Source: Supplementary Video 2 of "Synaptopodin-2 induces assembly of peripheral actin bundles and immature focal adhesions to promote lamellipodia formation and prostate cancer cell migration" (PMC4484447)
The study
The authors express Synpo2 in human PC3 prostate cancer cells, which have very little of their own, and use live imaging and staining to examine its relation to the actin cytoskeleton, focal adhesions, cell protrusions and migration after serum stimulation.

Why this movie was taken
To follow the protein itself in living cells. PC3 cells transfected with YFP-tagged Synpo2 were imaged by fluorescence microscopy in the presence of serum, at 40x, every 1 min for 43 min (44 frames). Only Synpo2 is shown; there is no separate actin marker in the panels. Left panel: YFP-Synpo2 in greyscale. Right panel: time-lapse composite of the same cells and same signal, where green is the signal accumulated over time and red is each succeeding time point (overlap looks yellow); the colours are not two different proteins. The legend gives a 10 µm scale bar; no clock is printed.

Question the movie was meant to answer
How does Synpo2 behave over time in different parts of the cell, and if it moves, in which direction?

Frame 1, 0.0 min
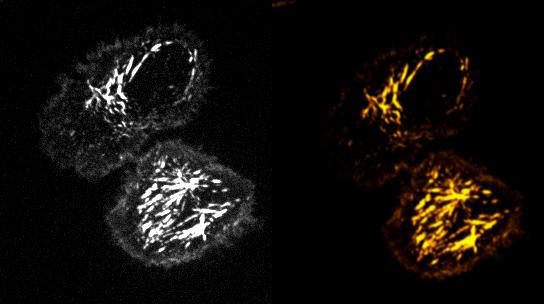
These PC3 prostate cancer cells carry little Synpo2 of their own, and only the introduced YFP-Synpo2 is fluorescent, so the pattern reports an added pool. Synpo2 binds and bundles actin and also binds α-actinin and filamin [PMC10778272], and so can decorate contractile bundles. In spreading cells generally, actin polymerises at the edge and flows inward through the lamella, where myosin II gathers it into arcs and stress fibres, while focal adhesions transmit the tension to the substrate. Serum stimulates this machinery, partly through Rho signalling. The movie asks whether Synpo2 stays put on these structures or travels with them, and which way.

At the start, both cells already hold Synpo2 in two pools. In the lower cell, short thick rods, many roughly parallel, fill the central region, and some converge on star-like foci, probably nodes where contractile bundles meet. In the upper cell, Synpo2 forms a branched mesh and thin arcs around an oval unlabelled area, probably the nucleus. A broad, slightly ruffled margin holds only weak signal in both, so Synpo2 is either sparse there or not yet bundled. Without an actin or adhesion marker, the rods could be bundle segments or adhesion-associated ends. A single time point shows no direction; the composite has no history yet.

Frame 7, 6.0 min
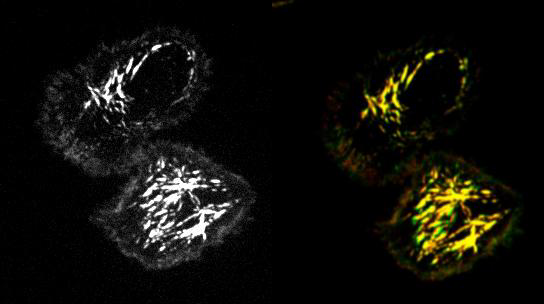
The cells remodel their margins quickly while the bundled Synpo2 in the centre barely moves, so the two pools behave differently. In the upper cell, the broad lobe gathers weak Synpo2 signal into a mottled band along its outer edge from about 2-3 min, and the zone behind it dims. The speckles of this band slide inward every minute while the outer edge holds still, several times faster than the rods move. This is retrograde flow, probably of a loosely anchored lamellar actin mesh that carries Synpo2. The lower cell pushes out a pointed protrusion on the side facing this lobe, and by 3-4 min a faint Synpo2 band lies behind it, parallel to the edge. That band may mark new lamellar actin collecting Synpo2, though ruffling that thickens the margin could also raise the signal.

In the lower cell, the star-like nodes hold their position, as expected of a network under balanced tension. The rods nearest the protrusion shift slightly toward the centre, leaving older positions uncovered in the composite. Rods elsewhere in both cells mostly shift inward too, from opposite sides, so stage drift cannot explain it; the step is still only a small fraction of a rod's length. A thin curved strand also becomes visible between two nodes, perhaps a bundle buckling or newly linking them.

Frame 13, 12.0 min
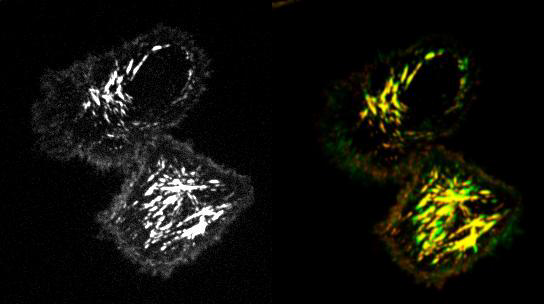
Both cells now begin to assemble discrete Synpo2 structures in the lamella, outside the existing central bundles, while the bundles already present creep inward. In the lower cell, the faint band behind the pointed protrusion persists, then becomes grainy from about 10 min and contains small spots and short streaks by 12 min, as the protrusion blunts. In the upper cell, short rods strengthen on the side facing its neighbour from about 9 min, and a row of small puncta appears between them and the margin by 11-12 min, where signal had been weak.

This order, diffuse signal first and then puncta, suggests that Synpo2 condenses onto lamellar actin as it is bundled, probably with α-actinin and myosin II. The puncta could also be associated with new adhesions. They are too new to show a direction of travel, but most older rods away from the middle now move toward it in both cells, and from all sides, by roughly a tenth to a fifth of a rod's length in these six minutes. That is convergence within each cell, as expected if contraction draws the network together.

Meanwhile the upper cell's lobe extends on its outer side and draws in its lower edge, its mottled band fading and its fast inward sliding slowing, so that band was transient. The star-like nodes stay anchored.

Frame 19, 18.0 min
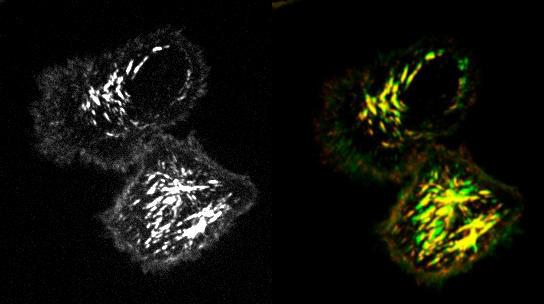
The lower cell consolidates some of its new lamellar Synpo2 into short rods, while its central network changes only slowly. Between the blunted protrusion and the older rods, a weak spot becomes a distinct rod by about 15 min and persists, and spots nearer the edge give way to slanted streaks roughly parallel to the central array. This is probably early bundling of lamellar actin, aligned by tension, though growth on adhesion-linked filaments would look similar. The new rod stays put while it brightens, then from about 15 min starts to creep toward the centre, by about a quarter of its length. Most rods around the periphery of both cells do the same, so the direction is centripetal, though slow.

The neighbouring margin thickens into a dense diffuse band at 13–14 min, then narrows and breaks up, more like a passing ruffle or actin pulse than stable bundling.

In the upper cell, the row of puncta fades by about 15 min without visibly travelling, so those noted at 12 min were mostly short-lived; the adjacent rod stays. The far perinuclear arc dims, perhaps from bundle disassembly, focus change or bleaching.

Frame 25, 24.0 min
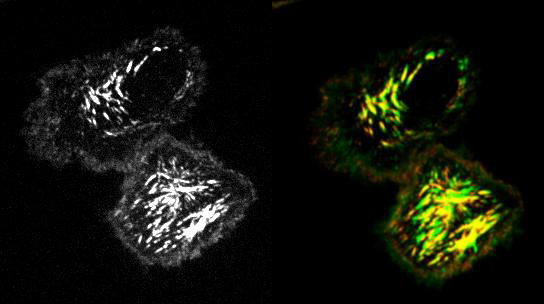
The lower cell tightens the flank facing the gap between the cells, and Synpo2 marks this briefly. A thin line strengthens along the concave margin from 19 min, is sharpest at 21–22 min and breaks by 23-24 min into short pieces, as the blunted protrusion draws back toward the cell body. This fits a transient peripheral actin bundle under tension, though folding of the retracting edge could also concentrate signal. The pieces end up slightly further in, but the margin retreats at the same time, so they are carried in with the edge rather than clearly flowing away from it.

The upper cell builds something more durable: from about 20–21 min the strand leading from its lowest rods becomes a continuous thin arc beneath the nucleus and persists, probably Synpo2 joining a bundle being aligned or assembled there. Its far arc, dim at 18 min, regains signal, which argues against simple bleaching. Its outer lobe keeps advancing.

In the lower cell, the rod formed by 15 min keeps creeping inward, and most rods outside the middle move the same way. Their slow pace suggests that bundles coupled to adhesions resist the pull. The upper node looks more radial, while the compact lower focus loosens into parallel rods, so "anchored" nodes still reorganise internally.

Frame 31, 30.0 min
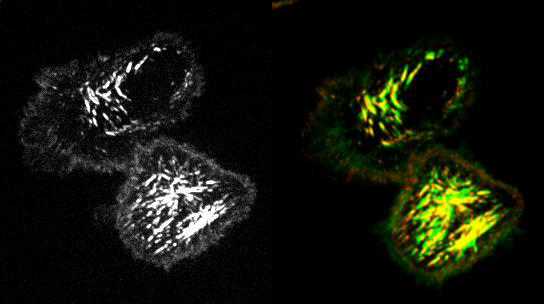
The lower cell extends its ordered Synpo2 array into the lamella on the side of the old protrusion. Faint streaks and spots sharpen just behind this flank at 26 min. By 27-30 min more short rods occupy the strip between the flank and the central array, mostly slanted like the older rods. Assembly thus seems to begin near the margin, probably as contractility aligns lamellar actin into bundles. Movement follows assembly: the rod that formed by 15 min can still be recognised and has shifted inward by roughly half its length or more, and nearby streaks slide the same way, slanting along their own axes. The flank also draws in, which narrows the strip and crowds these structures. From about 26 min that edge nearly stops while the rods keep moving inward, so retraction alone does not explain their motion.

From about 28 min, a very faint rounded outgrowth lies beyond this flank, perhaps a thin new sheet or bleb with little Synpo2.

The upper cell's arc beneath the nucleus thickens into beaded, partly doubled strands, supporting bundle maturation rather than a passing fold. A few weak streaks appear in the lamella below it from 27 min. The lower cell's upper node and dense rod cluster stay in place, so turnover remains mainly peripheral.

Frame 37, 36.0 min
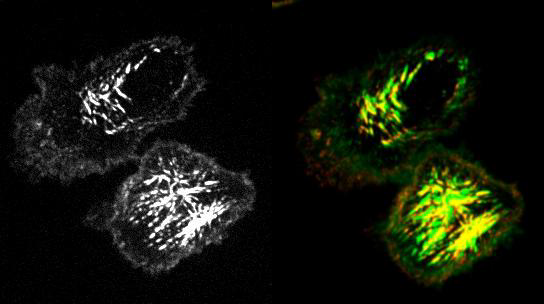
The lower cell pulls its Synpo2 network together while its margin spreads. The rods on the old-protrusion side look more like rows of beads by 36 min, and the outermost spots behind the flank have mostly cleared, leaving a darker strip. The strip widens from both sides: the outer rods move inward, including the one formed by 15 min, now more than its own length closer to the centre, and from 34-35 min the edge advances. Rods travelling in while the edge travels out is retrograde flow, not retraction. Between 34 and 35 min everything in both cells jumps two to three times further than in other minutes, so imaging probably skipped some time there. Beading would fit sarcomere-like bundles in which Synpo2 sits with α-actinin between myosin zones. The dense rod cluster develops spikes, some reaching toward the upper node, so it is being rewired rather than simply staying fixed.

From 35 min, diffuse Synpo2 thickens at this flank, probably new lamellar actin or a ruffle, and the faint outgrowth becomes pointed.

The upper cell's lobe broadens as a gap opens between the cells. A small Synpo2 ring appears in it at 33 min, brightens by 35 min and fades to a spot by 36 min, possibly an actin-coated macropinosome. A few separate specks lie further in from the ring. The arc beneath the nucleus persists as a beaded strand.

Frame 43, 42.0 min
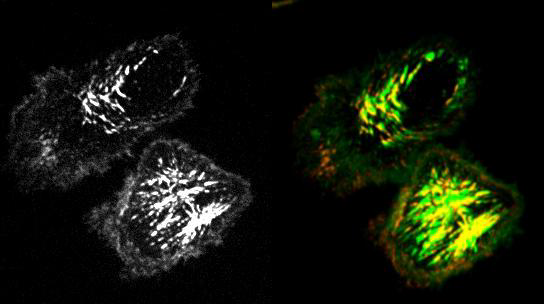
The lower cell gathers Synpo2 into a new arc along the flank facing its neighbour. The diffuse thickening seen at 35-36 min sharpens into a strand parallel to the edge by 37-39 min, and is still there, though patchier, at 42 min. From about 39 min a fainter band continues it around the lower margin, while the edge spreads beyond it and the pale outgrowth broadens and fills with weak Synpo2. This resembles a transverse arc, lamellar actin probably compacted by myosin II, though a ruffle base could look similar. The arc hardly nears the central rods, so its separation from the edge comes mostly from protrusion. Just inside it, the beaded rods do keep sliding inward, so the newest structure is the slow one here.

The upper cell builds a cluster of Synpo2 spots in its lobe, growing from the specks that lay further in than the ring and brightening steadily to 41-42 min, while the ring's own remnant fades. The cluster is therefore more likely early bundling than the same endocytic structure. Its strand beneath the nucleus remains as a row of beads, dimming only unevenly. As the lobe advances, the cell's far margin behind the nucleus has drawn in, so the cell is shifting toward its lobe.

The lower cell's main rods and nodes persist with small rearrangements. Overall, Synpo2 repeatedly appears first in the periphery, and rods formed there then move slowly toward the centre.

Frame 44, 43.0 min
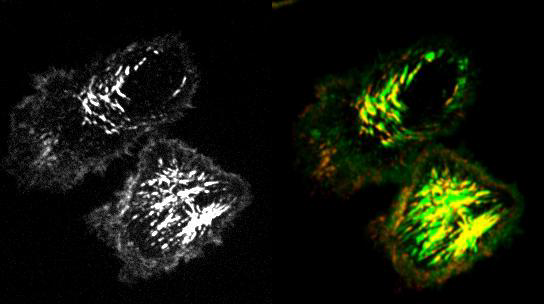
Both cells hold their Synpo2 architecture over this last minute, and the changes are small ones at the margin. In the lower cell, the flank arc persists as a patchy strand, now lasting about six minutes. That favours a real transverse actin bundle over a passing ruffle, though it still has not visibly moved toward the rods. The central rods, node and dense cluster keep their positions, as expected of bundles under balanced tension that turn over more slowly than one minute. The upper cell's lobe cluster also remains, as short slanted streaks, so early bundling now looks likelier than endocytic actin.

Across the movie, Synpo2 repeatedly gathers as diffuse signal or spots in the lamella, and some of it becomes rods. Rods outside the middle then travel inward from all sides in both cells, so slowly that a typical one covers about its own length in the whole movie; the composite records this as older positions left behind the displaced rods. This is periphery-first assembly followed by centripetal movement. What drives it, and whether actin moves with it, is not shown, because there is no actin or myosin marker.

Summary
Synpo2 binds and bundles actin. In these PC3 cells it occupies two pools that behave differently: slow central bundles and a fast-changing periphery. At 0 min, the lower cell holds rods converging on star-like nodes, and the upper cell has a mesh and perinuclear arcs. The lamellae contain only weak, diffuse Synpo2. Margins then remodel within minutes, and Synpo2 repeatedly gathers there. Bands appear at 2–4 min, and the upper cell's band slides quickly inward from a still edge. Puncta follow at 10–12 min, a lasting rod at about 15 min, and streaks and short rods at 26–30 min. In the lower cell, a flank arc forms by 37–39 min and lasts to 43 min. Many peripheral structures disperse, including the upper cell's puncta by 15 min. Rods that last move slowly toward the middle of each cell. The likely process is lamellar actin being compacted, aligned and pulled inward by myosin II, with Synpo2 joining as bundles form. Central nodes persist but rearrange, and the lower dense cluster develops spikes by 36 min. The upper cell's lobe advances through most of the movie while its far margin draws in, and a Synpo2 cluster builds in the lobe from about 35 min.

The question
The movie answers it: Synpo2 moves from the periphery toward the centre. It is dynamic at the periphery and longer-lived centrally: new spots, streaks and arcs arise in the lamella (10–15, 26–30 and 37–43 min), while the main central arrays remain recognisable from 0 to 43 min. About nine in ten of the longer-lived structures away from the middle move inward, from all sides and in both cells, which stage drift cannot produce. The motion is slow, roughly one rod length in 40 min for a typical rod. One rod that began as a spot at 10 min can be followed to 36 min, moving more than its own length inward, including while the nearby edge stood still or advanced. Diffuse lamellar Synpo2 can move several times faster, as in the upper lobe before 9 min. Not everything flows: the late flank arc hardly moved, the 12 min puncta faded in place, and behind the upper cell's nucleus some inward shift is the rear margin drawing in. An apparent gap in imaging between 34 and 35 min exaggerates movement there, but the direction is the same before and after it. In the companion movie with an actin marker, Synpo2 and actin streaks move inward together at roughly 0.1–0.2 µm/min, which supports retrograde flow of Synpo2-bearing bundles. Transverse arcs in other cells also flow centripetally and fuse into thicker bundles [PMC4714978]. The force behind the flow is not shown here.

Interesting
First, smooth strands become beaded: the upper cell's perinuclear strand and the lower cell's flank rods look like rows of dots by 36–43 min. This could mean sarcomere-like ordering of Synpo2 with α-actinin, or partial disassembly, since the strand also dims somewhat, though it is still there at the end. Beading is clear; its cause is uncertain. Co-imaging α-actinin and myosin II, with brief blebbistatin treatment, would test it.

Second, the upper cell's lobe advances with almost no bundled Synpo2 until late. Protrusion may not need Synpo2 bundles, which might instead follow as adhesions mature. I am fairly sure of the order, not the mechanism. Imaging actin and paxillin, with and without Synpo2, would test it.

Third, the lower cell's nodes keep their approximate place while their spokes rearrange, and they lie near the zone where inward movement from opposite sides meets. This suggests tension-balanced hubs with exchanging filaments. This is moderately supported; overexpression could itself create such nodes. FRAP, laser cutting of spokes, and comparison across expression levels would distinguish these possibilities.

